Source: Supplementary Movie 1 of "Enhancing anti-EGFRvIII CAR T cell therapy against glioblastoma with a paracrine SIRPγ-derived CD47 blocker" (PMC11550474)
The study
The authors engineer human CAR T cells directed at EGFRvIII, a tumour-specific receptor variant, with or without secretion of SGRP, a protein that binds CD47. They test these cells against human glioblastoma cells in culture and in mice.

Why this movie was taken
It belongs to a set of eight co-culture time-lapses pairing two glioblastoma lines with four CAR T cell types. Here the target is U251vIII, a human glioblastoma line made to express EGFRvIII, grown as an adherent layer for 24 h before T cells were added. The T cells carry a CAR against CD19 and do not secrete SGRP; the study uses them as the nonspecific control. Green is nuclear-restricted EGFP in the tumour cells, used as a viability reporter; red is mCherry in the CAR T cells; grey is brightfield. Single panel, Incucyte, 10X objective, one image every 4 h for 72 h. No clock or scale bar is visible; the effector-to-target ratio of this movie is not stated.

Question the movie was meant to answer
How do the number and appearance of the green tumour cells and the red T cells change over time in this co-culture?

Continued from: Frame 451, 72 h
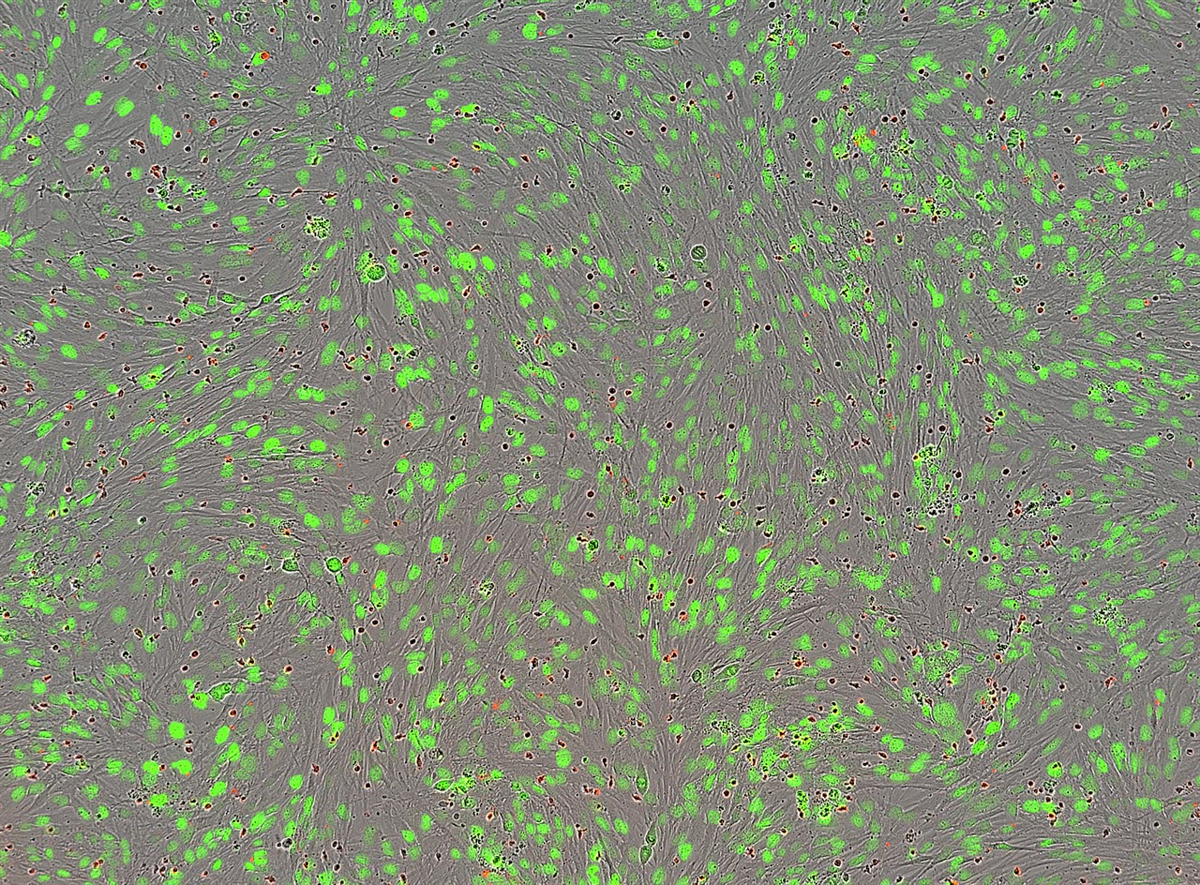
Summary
U251vIII glioblastoma cells grow and then hold as a sheet when the T cells' CAR has no expected antigen. At 0 h they form a nearly confluent layer with cell-free gaps and a few cells already granular, and small T cells lie scattered over it. Tumour cells spread and divide into the gaps, which are mostly closed by 12 h, and EGFP-positive nuclei rise by about 40% in 24 h. From 24 to 72 h the number levels off, cells pack into aligned streams, and the sheet turns over. Rounded cells with a central dark bar, consistent with mitosis, recur to 72 h, while single cells fragment or become granular. Several giant cells round up or bleb and are followed within hours by spread cells with large or multiple EGFP nuclei, more like failed division than death. Gaps beside rounded or retracted cells close again, one after more than 12 h. T cells become irregular by 4 h and keep changing position, so they probably crawl, yet they do not broadly enlarge or form growing clusters. This fits absent CAR signalling. Rare CAR-independent killing, crowding, failed division and nutrient depletion remain possible causes of the scattered deaths.

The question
EGFP-positive nuclei increase from roughly 720–750 to 1,000–1,050 in view by 24 h and then change little to 72 h, although faint, crowded nuclei and partly EGFP-positive remains make late counts approximate. Detected T-cell bodies number about 750 from 4 to 8 h and about 620 at 72 h, so they do not expand and may decline slightly. Their mCherry-positive area peaks at 4 h and falls about sevenfold by 72 h, most steeply between 28 and 48 h. In the companion movie with EGFRvIII-directed CAR T cells on the same tumour line, EGFP nuclei instead fall by more than four fifths, large T-cell clusters form and mCherry rises. The movie therefore answers the question clearly, and the contrast supports antigen-dependent killing there. It cannot separate small T-cell effects from culture effects without a tumour-only control.

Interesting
Giant tumour cells round up, sometimes bleb, and appear to respread with lobed or multiple nuclei, as between 32 and 36 h, 44 and 52 h, and 56 and 60 h. One was surrounded by T cells while rounded. In other tumour lines, live imaging links multinucleation to division without cytokinesis (PMC2669054). I am fairly sure of the recovery but, at one image per 4 h, less sure that each is the same cell or that mitosis is the cause. Imaging every 10 min with a chromatin label would test it, and would show that blebbed shapes should not be scored as kills from single images.

Tumour cells align into streams that converge at star-like foci, visible at upper left at 24 h and at several sites by 72 h. This may be crowding-driven alignment, as in other elongated-cell layers. Tracking orientation and density with and without T cells would test it.

Granular remains gather increasingly toward the lower right by 64–72 h. Some signal in both channels, so dead material may inflate both reporters. I am moderately sure of the clustering; T cells nearby do not prove attack. Caspase and membrane-integrity dyes, tumour-only wells and HLA class I blockade would help.

T-cell mCherry weakens far more than T-cell number. Falling expression in unstimulated cells or loss of the CAR-positive fraction could explain this. Bleaching alone is less likely, because mCherry stays high to 72 h in the EGFRvIII-directed co-culture, although stimulated, dividing cells could replenish it there. Flow cytometry for mCherry, CAR and viability, plus T-cell-only wells, would separate these.

